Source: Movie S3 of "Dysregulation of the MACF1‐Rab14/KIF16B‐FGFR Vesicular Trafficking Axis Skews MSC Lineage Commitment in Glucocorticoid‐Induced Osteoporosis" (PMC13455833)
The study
The authors ask how the glucocorticoid dexamethasone (Dex) affects mesenchymal stem cells, and test whether the cytoskeletal linker MACF1, with Rab14 and the motor KIF16B, has a role in the transport of FGF receptors (FGFRs).

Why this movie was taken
It belongs to a pair (S3 and S4) filming FGFR1 vesicles in live mouse C3H10T1/2 cells with or without Dex. From the order in the text this is probably the untreated control, but the file is not labelled. Red should be mCherry-FGFR1; the paper does not say what the green channel labels. Single panel, confocal, stated as 1 frame per 10 s after 20 ng/mL FGF2; no clock is printed. Scale bar 25 µm. Marks drawn by the authors: white and yellow circles, FGFR1-positive vesicles; white arrowhead, an immobile reference point; yellow arrow, a direction marker.

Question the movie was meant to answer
Do FGFR1-positive vesicles change position over time in these cells and, if so, how far and in which direction?

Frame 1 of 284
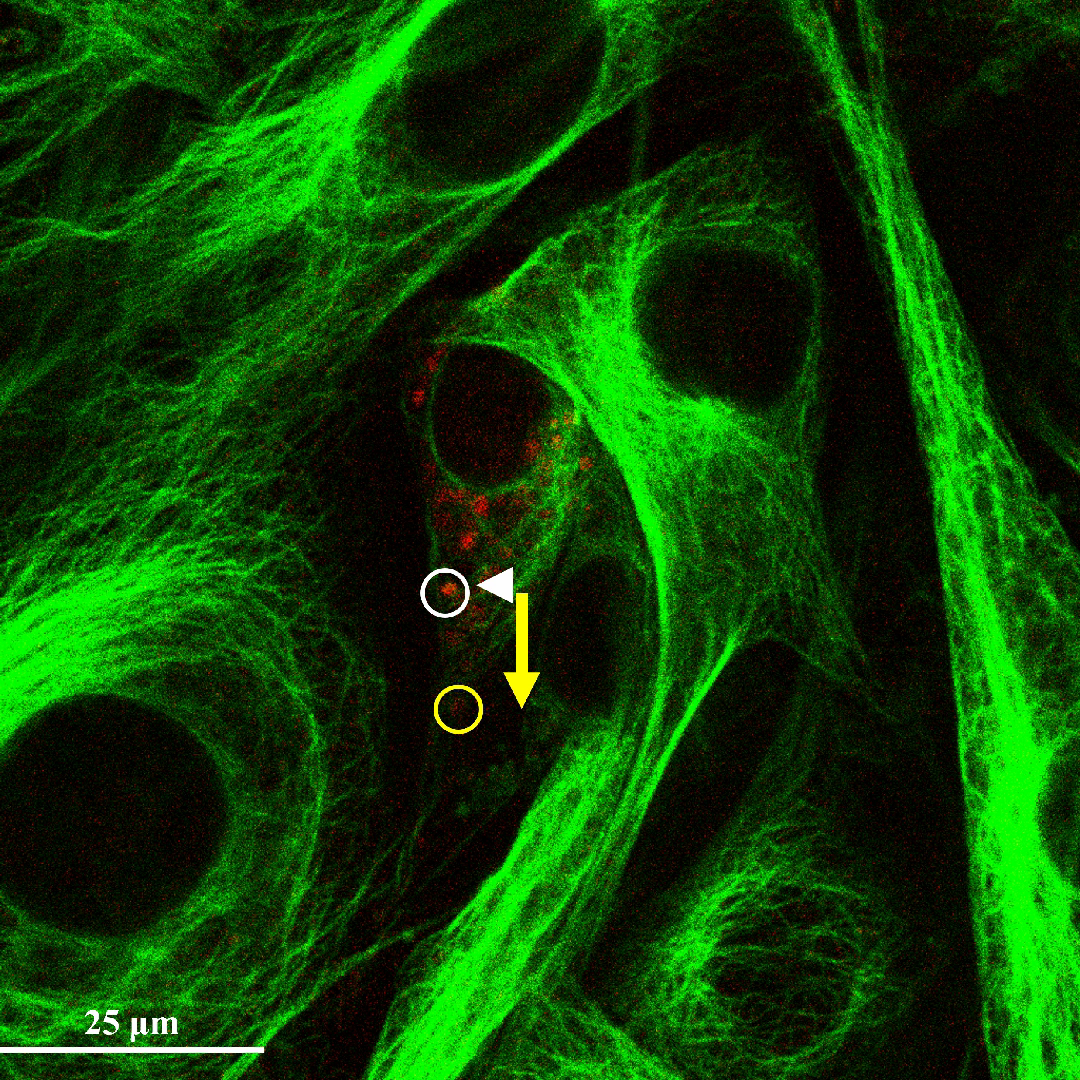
These mesenchymal stem cells sense FGF through receptors whose surface supply depends on vesicle traffic. New FGFR1 travels outward from the Golgi, while FGF2 binding drives receptor into endosomes for recycling or degradation. In other work, Rab14 recruits the plus-end-directed kinesin KIF16B to carry FGFR-containing vesicles along microtubules toward the cell surface, and MACF1, which binds both actin and microtubules, could help organise those tracks. The movie asks whether FGFR1 carriers actually travel, and which way.

The fibrous network arches around unlabelled nuclei and bundles along the long processes, so it is probably microtubules, although intermediate filaments can look similar. Clear mCherry-FGFR1 puncta are largely confined to one cell, as expected if few cells express the construct. There the receptor clusters beside and below the nucleus, with a few puncta at its far edge. This fits a Golgi or endosomal pool, but without a compartment marker the frame cannot separate outgoing from internalised receptor.

The white-circled vesicle lies at the outer part of this cluster, about 10 µm from the nuclear edge. Only faint signal occupies the yellow circle, roughly 11 µm farther from the nucleus along the arrow. A single frame shows distribution, not transport.

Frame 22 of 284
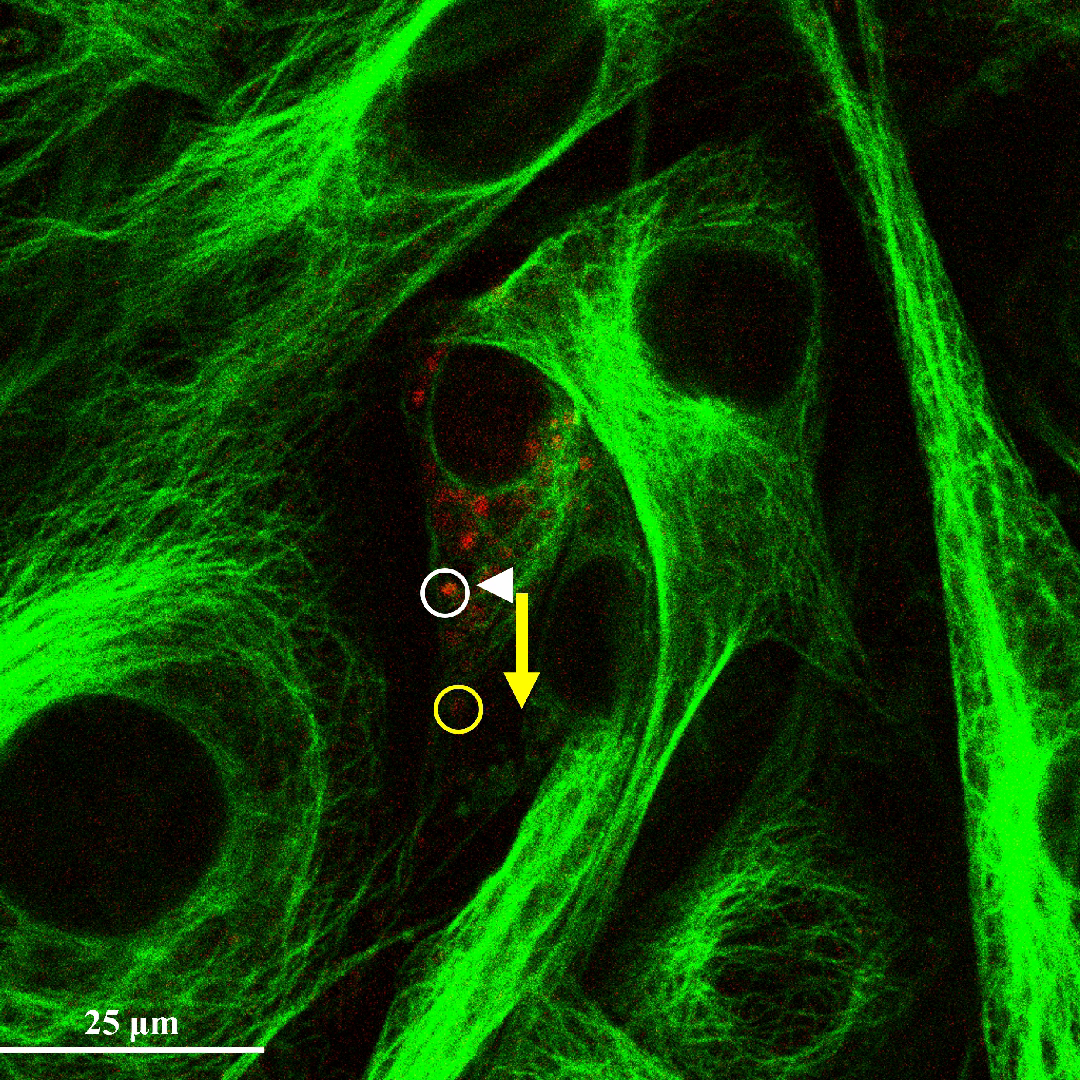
This interval carries no information about FGFR1 transport, because frames 1 to 22 show the same single image of the cell. The white-circled vesicle, the puncta around the nucleus, the faint receptor signal in the yellow circle and every strand of the fibrous network are repeated down to the camera noise. Living endosomes and filaments would jitter over any real interval, so the stillness does not show tethering or pausing.

No biological time passes here. Reading the 21 steps at 10 s each would give about 3.5 minutes of apparent arrest, and that would mislead: early endosomes on long runs in other cells travel at about 0.3 µm/s (PMC10494930), fast enough to cover the distance between the two circles in under a minute. Frame number is therefore not a clock in this file, and speed must be counted from new images of the cell.

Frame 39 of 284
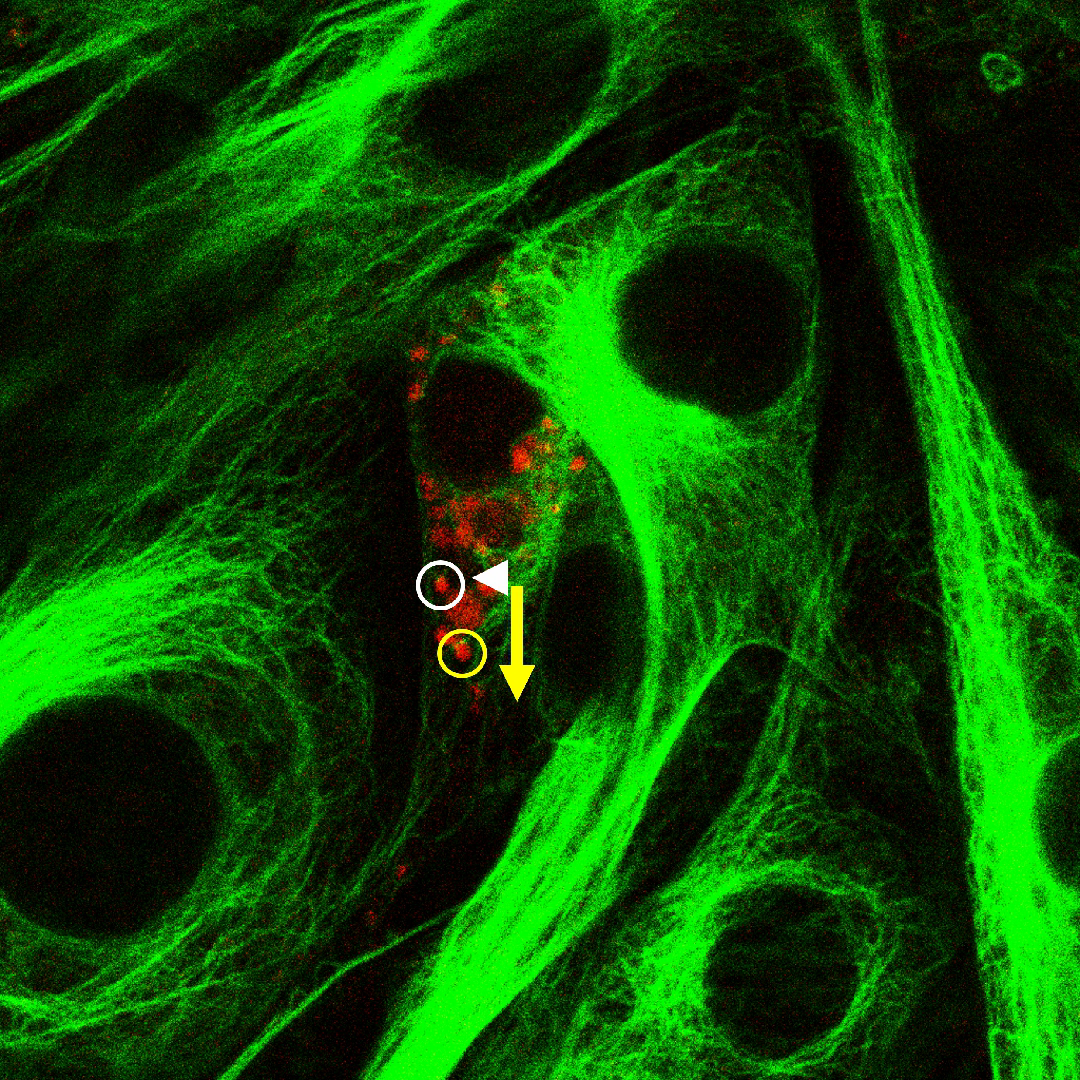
The cell is now shown in a different state, and the change cannot be read as transport. The fibrous network, the nuclear outline and the receptor puncta all differ at once: a neighbouring nucleus once overlain by filaments is clear, and the bundles are brighter. That is more rearrangement than one 10 s step should bring, so the opening still is probably not the moment just before this image.

The white-circled vesicle lies within 1 µm of its earlier place, but a bright mCherry-FGFR1 punctum now fills the yellow circle about 6 to 7 µm from it, where the opening still had only faint signal 11 µm away. Reading this as a 4 µm dynein-driven return toward the nucleus would need continuity that the file does not show.

Receptor puncta are also brighter and more numerous around the nucleus, just beyond the yellow circle, and in the cell's thin process, where there are two. Endocytosis after FGF2 could build such a pool, but across a break in time a less bleached cell or another focal plane would look the same. This image is the safer baseline for judging movement.

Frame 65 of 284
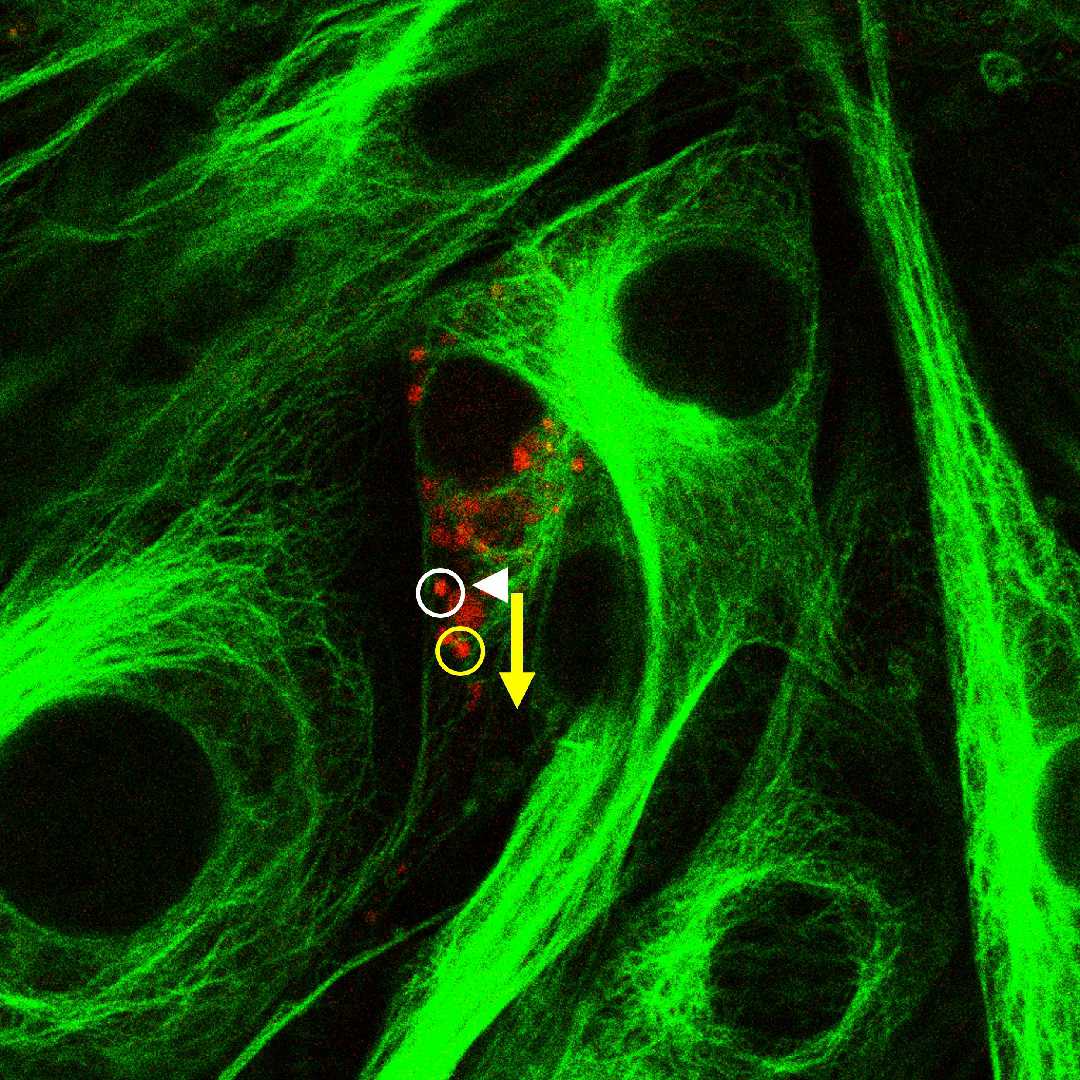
The FGFR1 carriers mostly hold their places over this interval, so no directed run is seen. The circles draw closer, from about 7 to 6 µm, but the two mCherry-FGFR1 puncta inside them approach by only about 0.4 µm. Much of that convergence is therefore placement of the marks, and the "immobile" reference itself is redrawn by a similar amount. The puncta around the nucleus and the pair in the thin process also keep their pattern, as expected for paused, tethered or crowded endosomes near the Golgi region.

The fibrous network, by contrast, changes subtly: fine strands beside neighbouring nuclei and bundles in the long process rearrange while the nuclei stay put. Microtubule growth and shrinkage, filament sliding or a small focus change could each do this. The contrast between still carriers and moving strands is partly false, however, because the first network update carries a repeated receptor image; only one new receptor image arrives here. Some puncta look slightly dimmer, more likely from bleaching or focus than receptor loss.

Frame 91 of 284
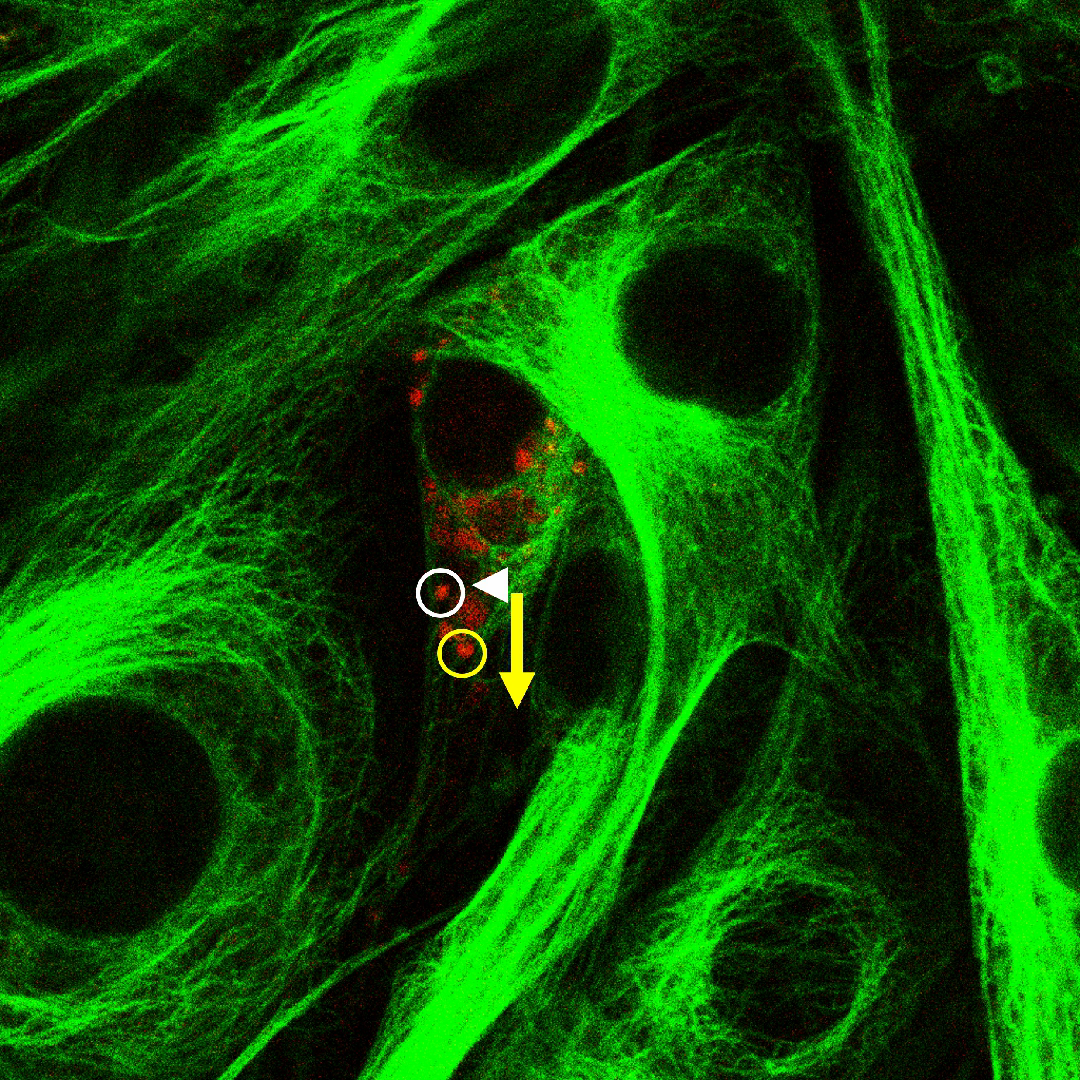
The FGFR1 carriers stay confined here, moving locally without net travel. The yellow-circled vesicle ends a few tenths of a micrometre from where it began. Its circle shifts toward the nucleus and then back, so this is no directed step along the arrow. The white-circled vesicle wobbles by a similar amount, which sets the noise level for reading any displacement. Tethering, crowding among endosomes, or opposing kinesin and dynein pulls would each give such wobble, and the movie cannot choose between them.

The surrounding network is remodelled only in its fine strands: more cross one neighbouring nucleus, while a blunt bundle end loses definition. Since several layers change together, slow focus drift probably contributes. The main bundles persist, as expected for intermediate filaments or for microtubules stabilised by, for example, a taxane-based live dye.

Receptor signal dims in several puncta, including the faint ones beyond the yellow circle, without matching gains elsewhere, so bleaching or defocus fits better than delivery to the surface.

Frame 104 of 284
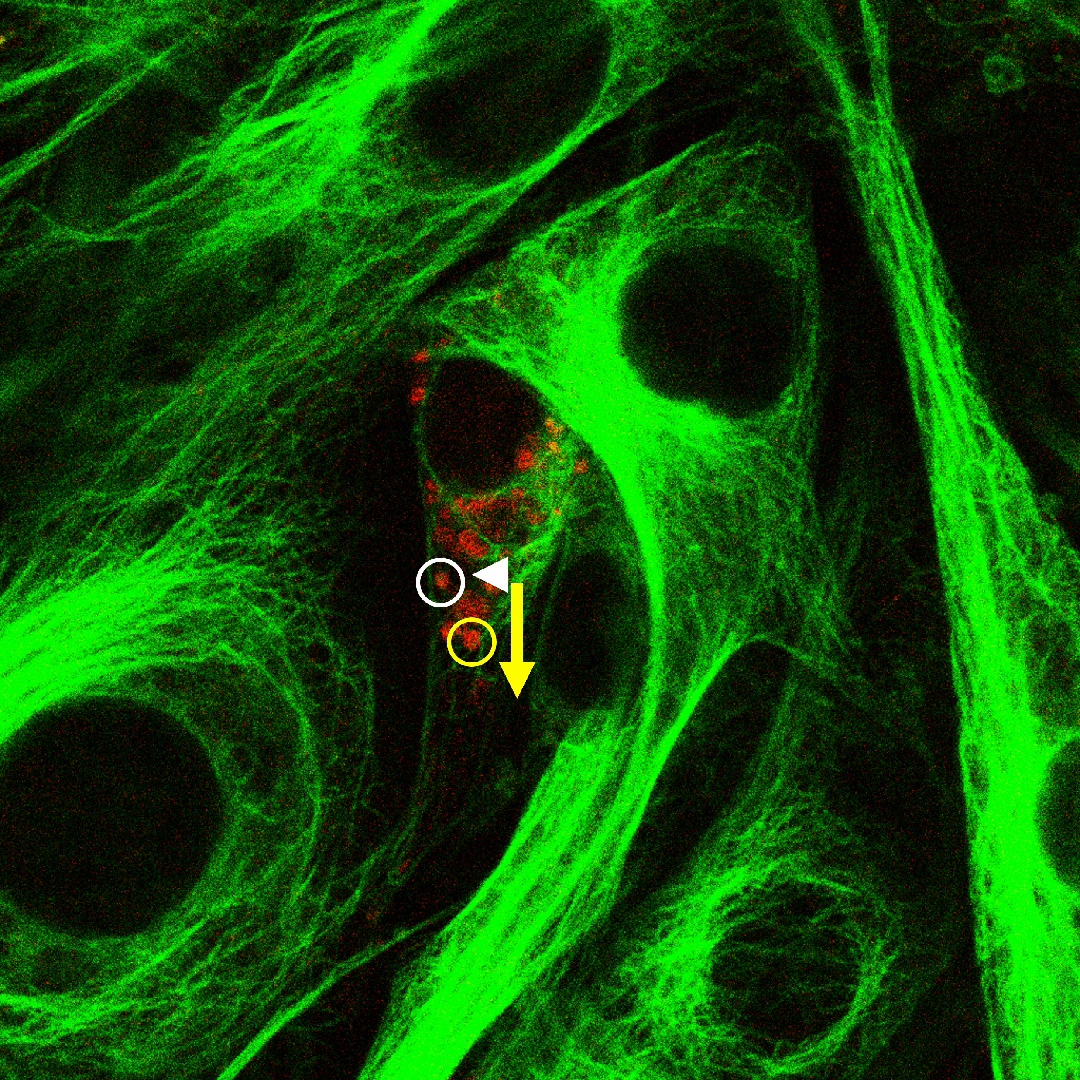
The two circled FGFR1 carriers shift together toward the nucleus, by roughly 1 µm against the arrow, while their nucleus, the puncta at its far edge and the receptor clump beside the nucleus stay put. This is a local displacement rather than drift of the whole cell. The white-circled vesicle and its arrowhead are therefore not a fixed reference here. Relative to that vesicle, the yellow-circled one moves only about 0.6 µm, mostly sideways, so outward transport is still not shown.

A shared shift could come from cytoplasmic contraction, movement of a common filament scaffold, or short dynein-driven steps. However, a punctum beside the yellow circle barely moves, which argues against uniform flow.

Fine strands over the neighbouring lower nucleus thin out and the blunt bundle end sharpens again, reversing the previous interval's changes. That favours fluctuating focus over steady remodelling or one-way focus drift. The two receptor puncta in the thin process keep their place and brightness, with no sign of delivery.

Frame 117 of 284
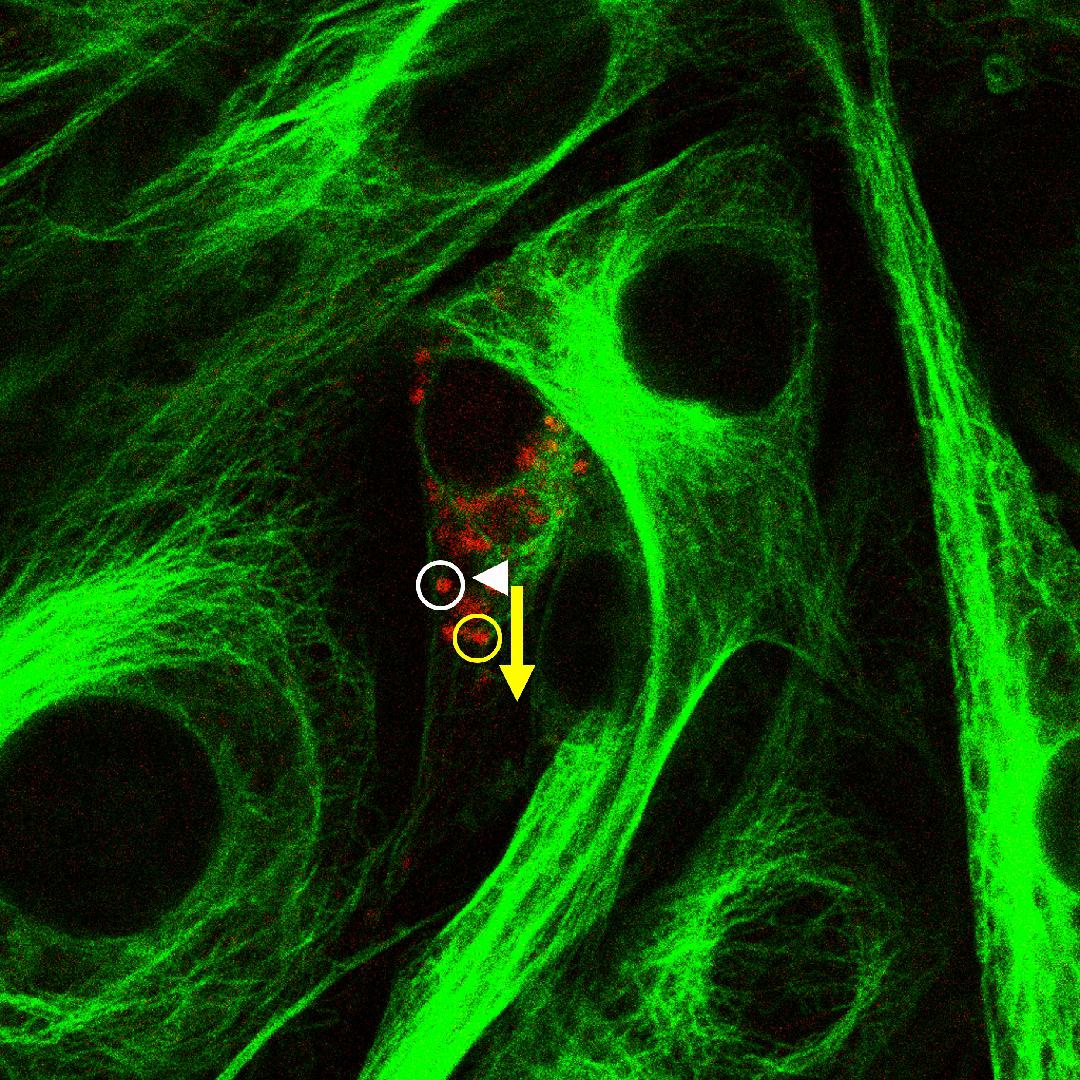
The FGFR1 carriers are still jostling locally, without outward transport. The yellow-circled vesicle shifts about 0.8 µm sideways and away from a neighbouring punctum that stays put. The white-circled vesicle drifts about 0.4 µm outward, partly undoing its earlier inward shift. Their spacing along the arrow therefore shrinks by roughly 0.5 µm, largely because the supposed reference moved.

The two carriers now move in different directions, so the common displacement seen last time was probably transient and not sustained dynein-driven transport. Loose tethering, brief motor pulls or stirring by the surrounding cytoplasm could each produce such uncorrelated steps. The yellow-circled signal also looks wider sideways, which could reflect a deforming endosome or two overlapping vesicles.

The main bundles persist while fine strands reappear across the lower neighbouring nucleus, again consistent with small focus changes. The receptor clump beside the nucleus keeps its place. In the thin process no new puncta appear, and the nearer of the two shifts slightly, about 0.3 µm, toward the cell body.

